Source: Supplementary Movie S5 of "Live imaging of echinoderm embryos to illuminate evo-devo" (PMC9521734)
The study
The authors adapt labelling, mounting and long-term live imaging methods to early embryos of several echinoderms (one sea urchin, two sea stars), so that cell shape and cell contacts can be compared between species.

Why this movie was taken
It is the example for the sea star Patiriella regularis. Immature oocytes were injected with mRNAs for HRAS-GFP (green, membranes) and H2B-RFP (magenta, nuclei/chromatin), kept overnight, matured with 1-methyladenine and fertilized. No genetic or drug perturbation is described. The embryo sits in sea water in a sealed glass-bottom chamber, without gel. Single panel, lateral view, starting at the 2-cell stage. Imaged on an inverted confocal (Zeiss LSM 800, 20X, NA 0.8) at about 20 °C. The printed clock runs from 00:00 to 229:07, most likely minutes:seconds, which gives about 3.9 min per frame over 60 frames. Scale bar 20 µm. How the z-planes were rendered for this movie is not stated.

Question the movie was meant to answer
How do the number, shape, arrangement and contacts of the cells, and their nuclei, change over time in this embryo?

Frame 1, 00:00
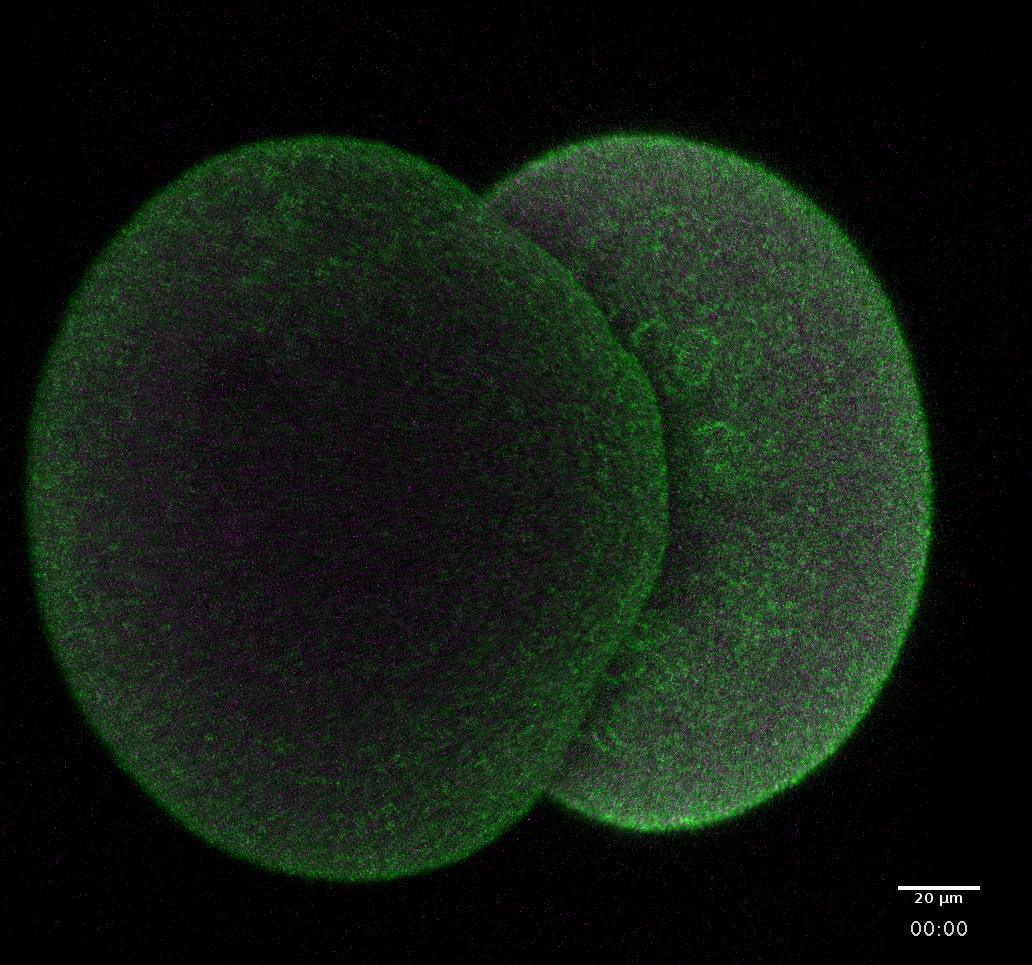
The system is a sea star embryo just after first cleavage: two large blastomeres that share the egg's cytoplasm and rely on stored maternal supplies. In sea stars, early divisions are complete and radial but only roughly equal; in this species blastomere volumes already vary measurably at the four-cell stage (PMC9380389). They cut the egg into smaller cells without growth, and the spindle in each cell sets the next cleavage plane. Early sea star blastomeres adhere only loosely within the fertilization envelope, and later join into a hollow epithelium (PMC11112164). The movie follows how these contacts and arrangements develop. HRAS-GFP reports membranes, and H2B-RFP reports chromatin, both translated from injected mRNA.

Here the two blastomeres are fully outlined by HRAS-GFP, rounded and similar in size, one partly overlapping the other in this view. Their smooth, convex outlines and the deep notches between them suggest that cortical tension outweighs adhesion, though the overlap hides the true extent of contact. H2B-RFP is mostly a faint haze, so its protein may still be largely cytoplasmic or hidden by yolky cytoplasm. One compact spot, barely brighter than the haze, lies in the outer half of the nearer blastomere and is probably its nucleus; the farther one shows none, and the cell-cycle phase cannot be read. Several small HRAS-GFP rings lie near the contact in the farther cell; they are probably membrane folds, blebs or vesicles, since there are too many for a single nucleus.

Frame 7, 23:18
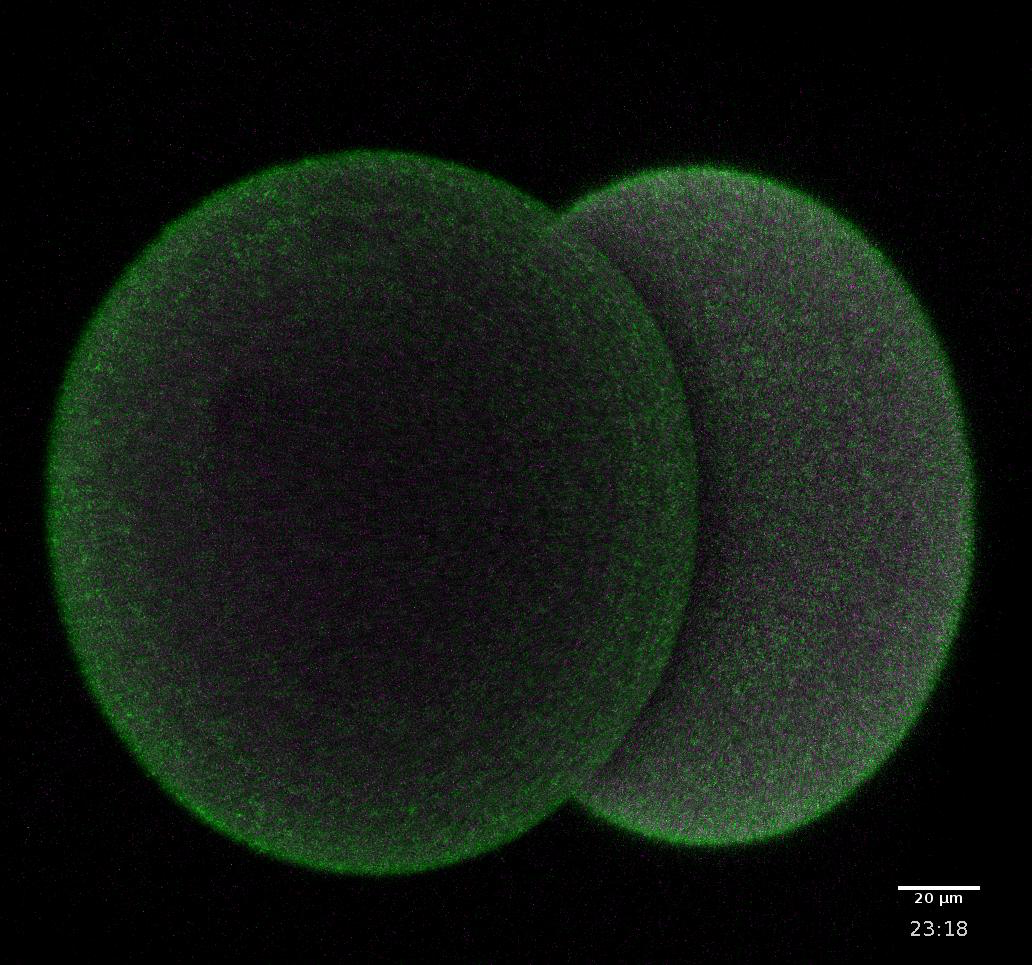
The embryo stays at the two-cell stage for these 23 minutes, with no cleavage furrow in either blastomere. This is probably the gap between cleavages, when DNA replication and spindle assembly proceed out of sight. The faint H2B-RFP spot in the nearer blastomere is still there at 03:53, almost lost at 07:46 and gone from 11:39. That is probably a nucleus slipping deeper into yolky cytoplasm, although breakdown cannot be excluded, and the spindle axis cannot be read.

The HRAS-GFP rings near the contact are gone within the first four minutes. Such a brief life fits membrane folds or blebs left by recent cytokinesis and then absorbed, although a small shift in focus could also hide them. The nearer blastomere loses the blunt corner facing its sister. Its outline then wavers, and it is closest to circular at the end, after a change within the last four minutes. HRAS-GFP also brightens by about 15% at 19:25, most along the nearer cell's side facing its sister, and drops again by 23:18. Both changes may reflect the cortex preparing for mitosis, but one frame each cannot establish it, and rotation could contribute. The notches persist, so the sisters show no sign of flattening together.

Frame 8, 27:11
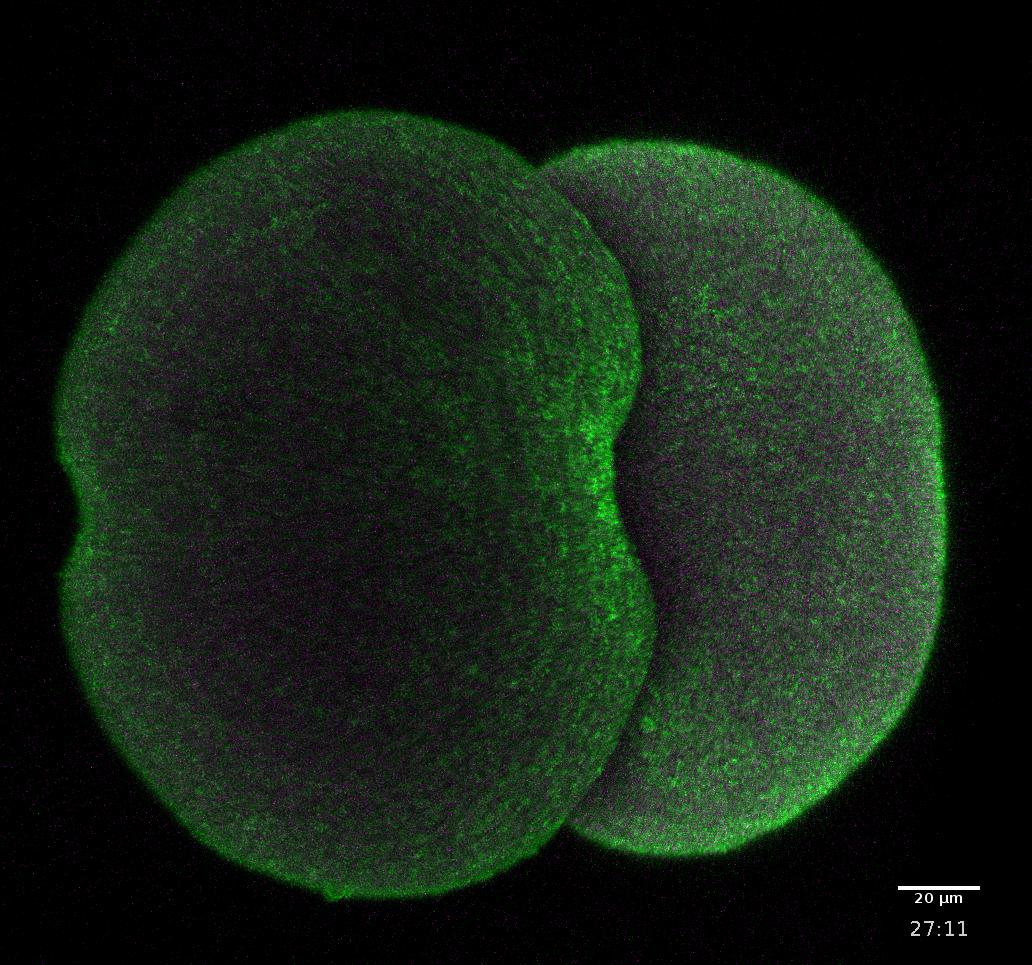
The nearer blastomere has entered second cleavage. Within one four-minute interval it lengthens parallel to its contact with its sister, and its equator pinches inward on both the outer side and the side facing the sister. Underneath, the anaphase spindle has probably activated RhoA at the equator, so that an actomyosin ring contracts there. The furrow cuts roughly at right angles to the first cleavage plane and near mid-length, as expected for radial, nearly equal cleavage with the spindle along the cell's long axis. HRAS-GFP brightens at the furrow facing the sister, probably because membrane is gathered or folded there, or is seen more edge-on.

The farther blastomere lengthens slightly and its outer edge flattens, but it has no clear furrow. It is probably just behind, as such flattening often precedes ingression. The furrow makes mitotic rounding at 23:18 more plausible. H2B-RFP still resolves no chromosomes, so anaphase is inferred.

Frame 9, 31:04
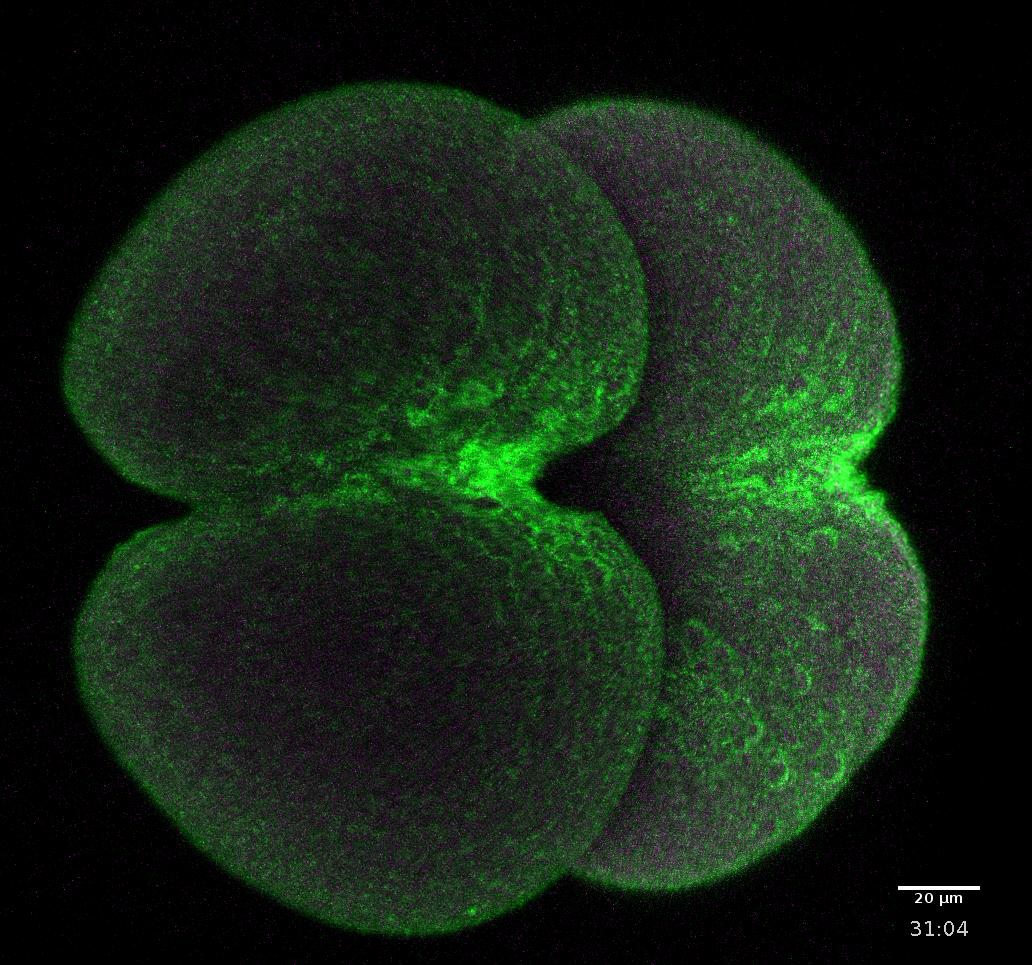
Both blastomeres are now in second cleavage, turning two cells into four. In the nearer one, the contractile ring has drawn the furrow in from both sides within four minutes, and a crease joins the notches across its face. The daughter halves bulge apart, but whether a cytoplasmic bridge remains inside cannot be seen. The farther blastomere has gone from a flattened edge to a clear outer furrow, so it lags only slightly, as expected when sisters inherit nearly the same cell-cycle timing. The two furrows line up, implying roughly parallel spindles, as in radial cleavage.

HRAS-GFP concentrates at both furrows in streaks and folds. Cortical flow and ring contraction probably crumple surface membrane there faster than it is smoothed; added vesicle membrane could contribute. Small HRAS-GFP rings reappear in the farther cell, some well away from its furrow. Their return during cytokinesis strengthens the link to transient division-related folds or blebs. H2B-RFP still resolves no chromosomes.

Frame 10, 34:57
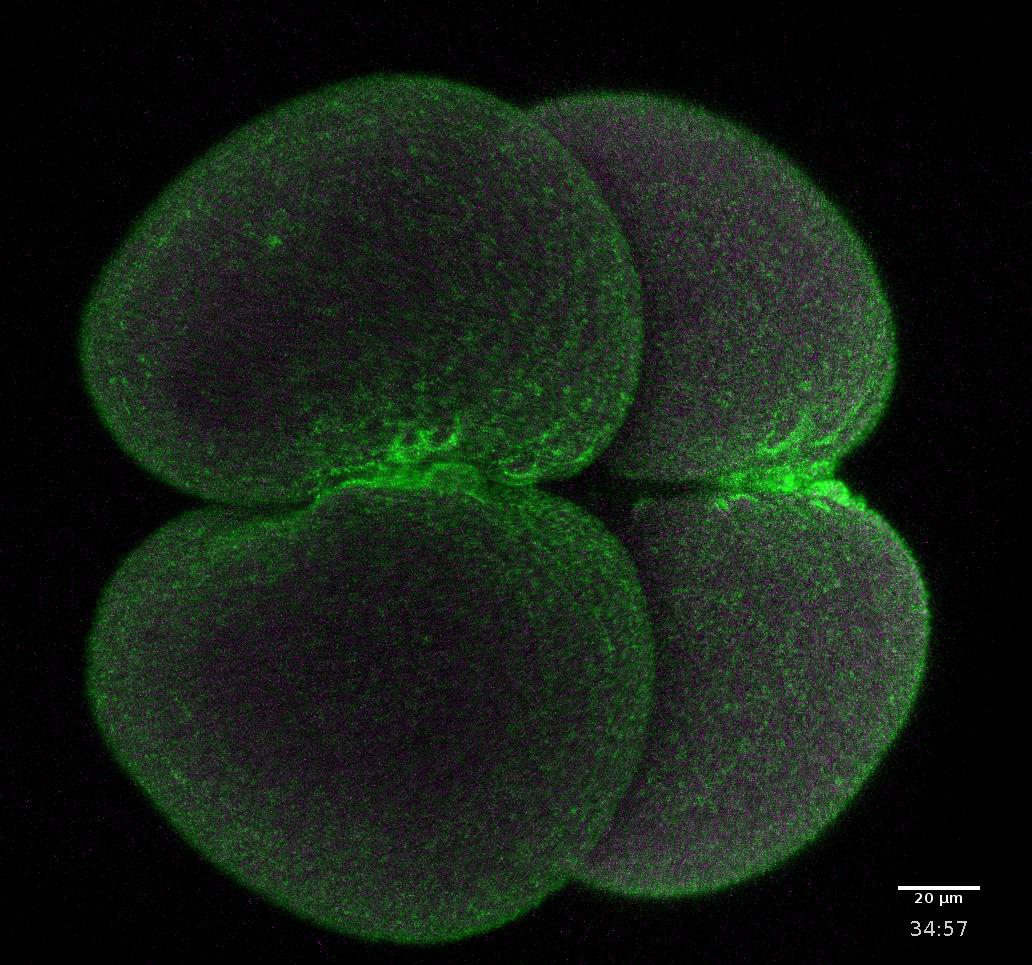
The embryo has essentially reached four cells, as second cleavage closes in both blastomeres. In the nearer pair, the boundary now runs as one crease between the notches. The wide cleft facing the sister pair has narrowed to a slit as the daughters bulge toward each other. With the ring nearly closed, each daughter is probably rounding its half of the cytoplasm against its neighbour; this need not mean adhesion, and a thin cytoplasmic bridge could remain hidden. The farther cell has nearly caught up: a dark cleft now enters from its inner side and meets the HRAS-GFP-rich furrow from the outer side.

HRAS-GFP has condensed from broad streaks into a narrow band of folds, with small bleb-like bulges at the farther pair's outer furrow, as expected if ring closure gathers surplus membrane. The scattered rings in the farther cell have vanished within four minutes, again supporting transient membrane folds. The four cells stay similar in size, with aligned division planes, as in radial cleavage. No H2B-RFP nucleus can be made out in the new daughters yet.

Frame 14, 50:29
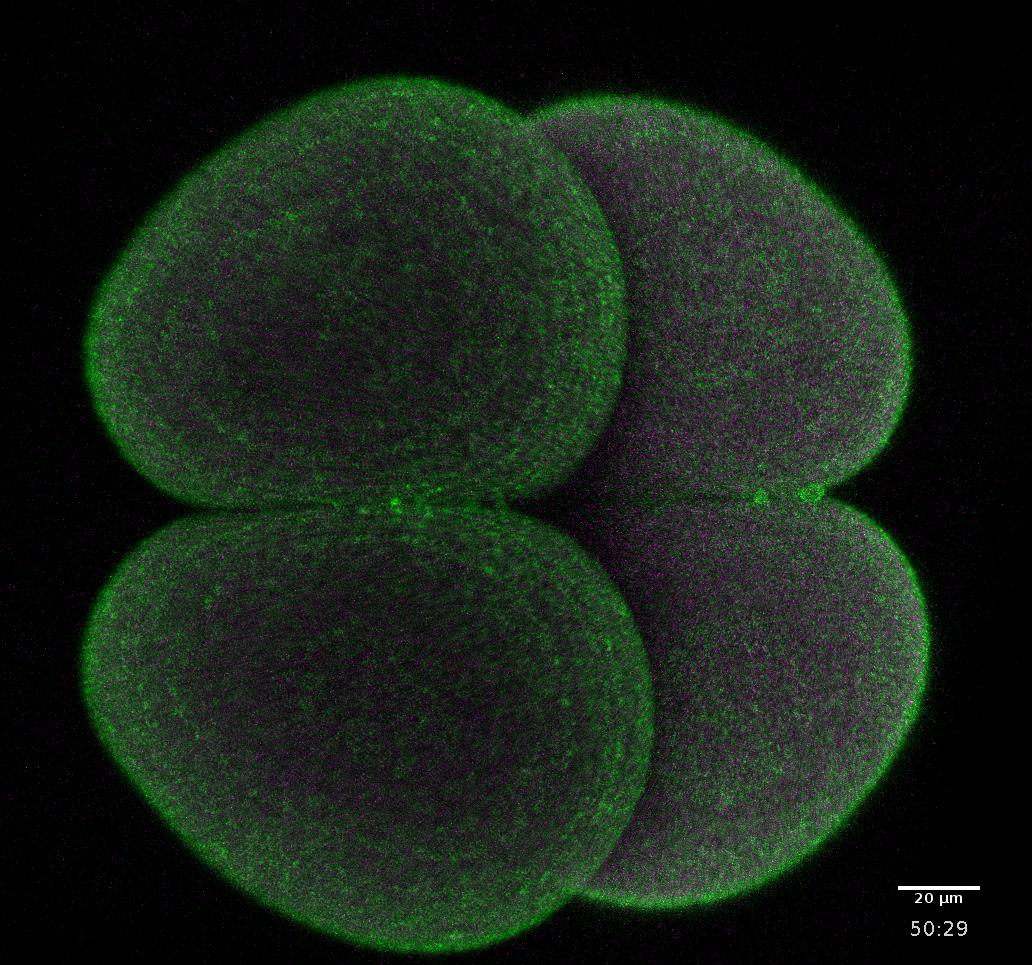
The embryo has completed second cleavage and settled into the four-cell stage, with sisters pressing together as the cleavage cortex relaxes. The HRAS-GFP folds at both furrows shrink most within the first four minutes, then fade until the boundaries are little brighter than the rest of the surface by 46:36. Probably the actomyosin ring disassembles and the surplus membrane spreads or is taken up by endocytosis.

Each sister pair now meets along a straighter, flatter boundary. In the farther pair, the rounded inner corners and the gap between them, still clear at 42:43, are largely lost by 46:36, so these sisters probably broaden their contact as tension falls, though a focal shift could contribute. Deep outer notches persist, so adhesion remains limited.

H2B-RFP gives a very faint spot at 38:50 and 42:43 in the lower nearer cell, and a weaker one, at the limit of detection, in the upper. They are probably re-formed interphase nuclei, but both are lost in the haze by 46:36, too early to be read confidently as breakdown rather than a move deeper.

Small HRAS-GFP bodies dot both boundaries at the end. They may be blebs or midbody remnants, and their appearance after furrowing weakens the link between such rings and active ring contraction. No new furrow appears.

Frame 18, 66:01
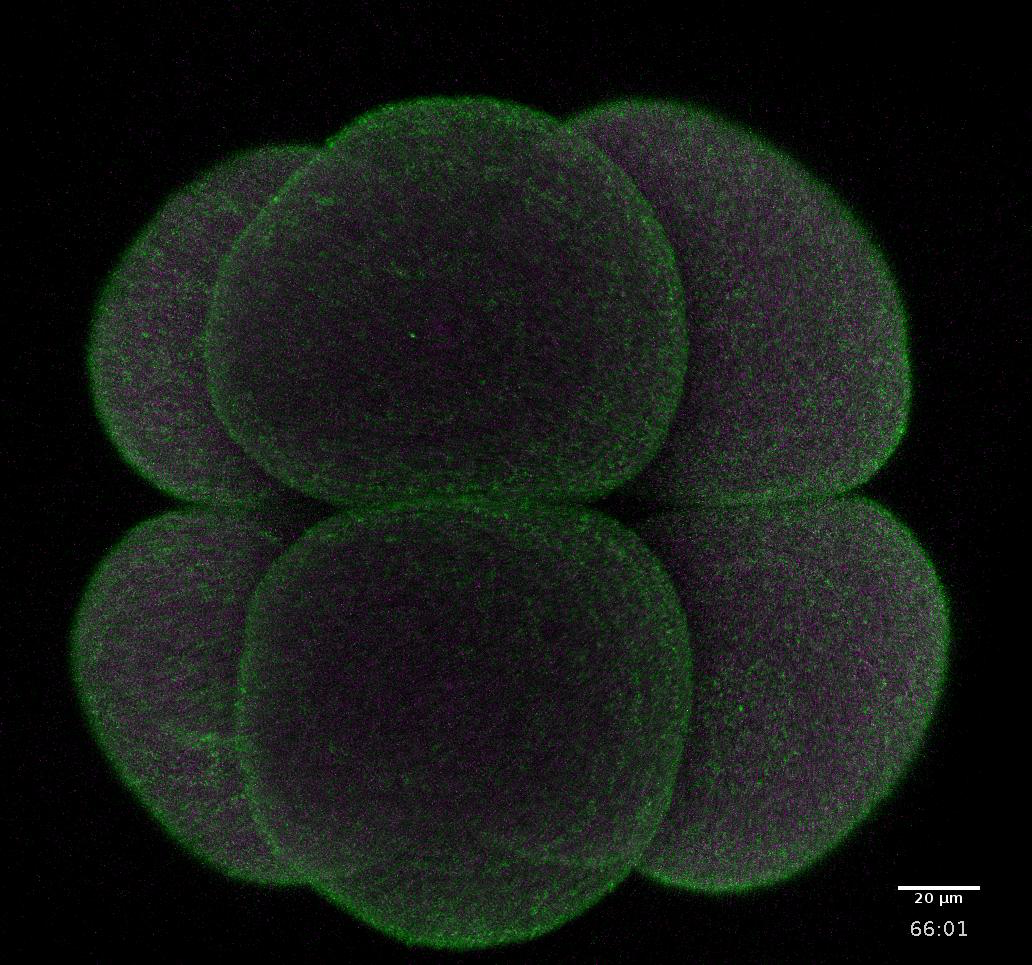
The embryo has gone through third cleavage, and six cells are now visible. After about 12 more minutes at four cells, both nearer blastomeres furrow between 58:15 and 62:08, roughly 35 minutes after second-cleavage furrowing began. Their shared timing suggests cell-cycle clocks still in step. Each splits into a nearer daughter and one partly hidden behind it, so the spindles had probably turned toward the line of sight, across both earlier planes, as in radial cleavage. In related sea stars this third plane separates the animal from the vegetal half (PMC9380389).

The farther pair probably divided too, with daughters hidden beneath, making eight. One of these cells has a dented outer edge rich in HRAS-GFP at 62:08, as a furrow would produce, but its division is not seen directly.

HRAS-GFP folds line the new boundaries at 62:08 and mostly fade by 66:01, as after second cleavage, while the daughters round up. The bodies on the farther pair's older boundary dwindle and vanish, so they were probably absorbed or shifted from view. H2B-RFP resolves no clear nucleus in these frames.

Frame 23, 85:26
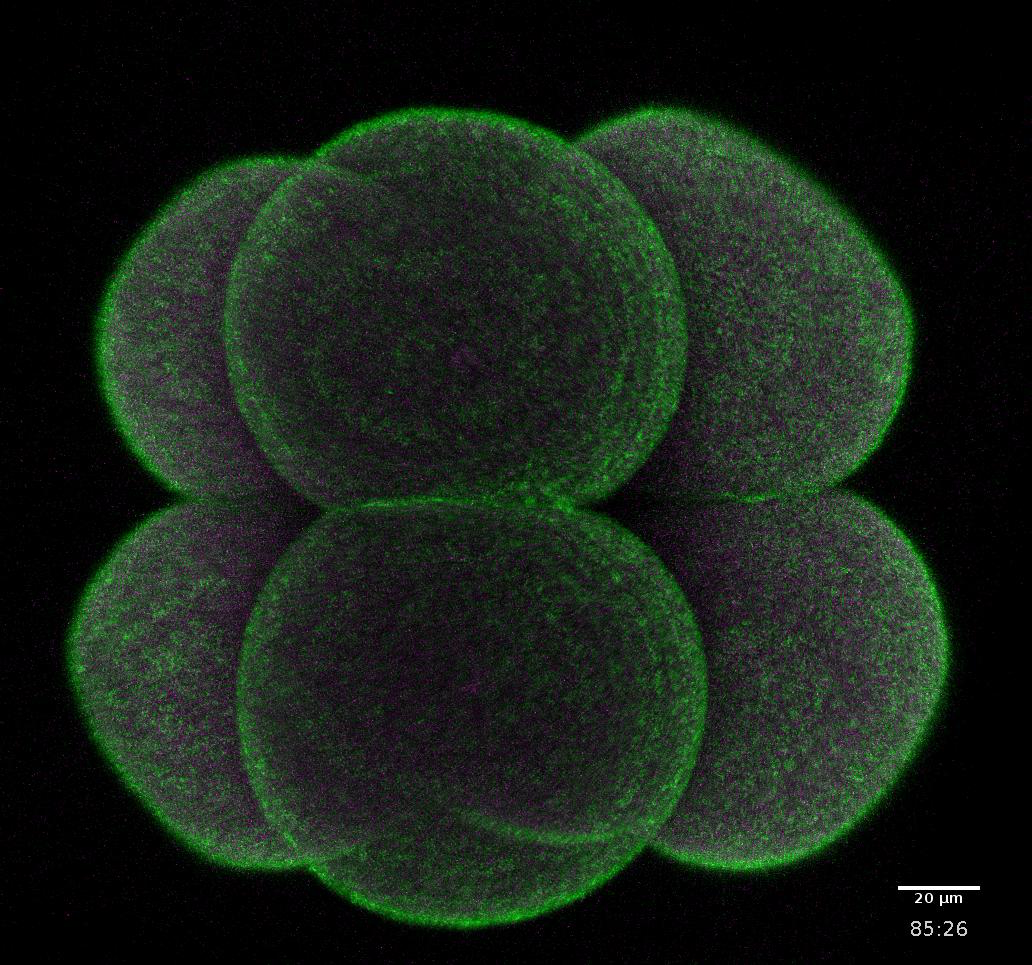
The embryo spends this interval between third and fourth cleavage, and H2B-RFP now reveals nuclei clearly for the first time. Spots are detectable by 69:54 in the upper nearer and lower farther cells, by 73:47 unmistakably in the lower nearer cell, and by 77:40 in the upper farther one. They are clear at 81:33, one in each of these four cells. Interphase nuclei are probably importing H2B-RFP as more is translated, though smaller cells also leave less yolky cytoplasm in the way.

By 85:26 these spots have largely faded, leaving only faint traces in the nearer pair. Their near-synchronous loss probably marks nuclear envelope breakdown as fourth mitosis begins: unbound H2B-RFP disperses, and compact chromosomes are hard to detect. A focal change could contribute.

In the same last step, HRAS-GFP brightens by about a fifth over the whole embryo, at cell edges and faces alike, while the H2B-RFP haze rises only a few per cent. The nearer cells also become rounder, consistent with the cortex tensing and its surface roughening before division. Six cells remain visible and none furrows, about 25 minutes after third cleavage. Contacts remain limited, with deep notches between cells.

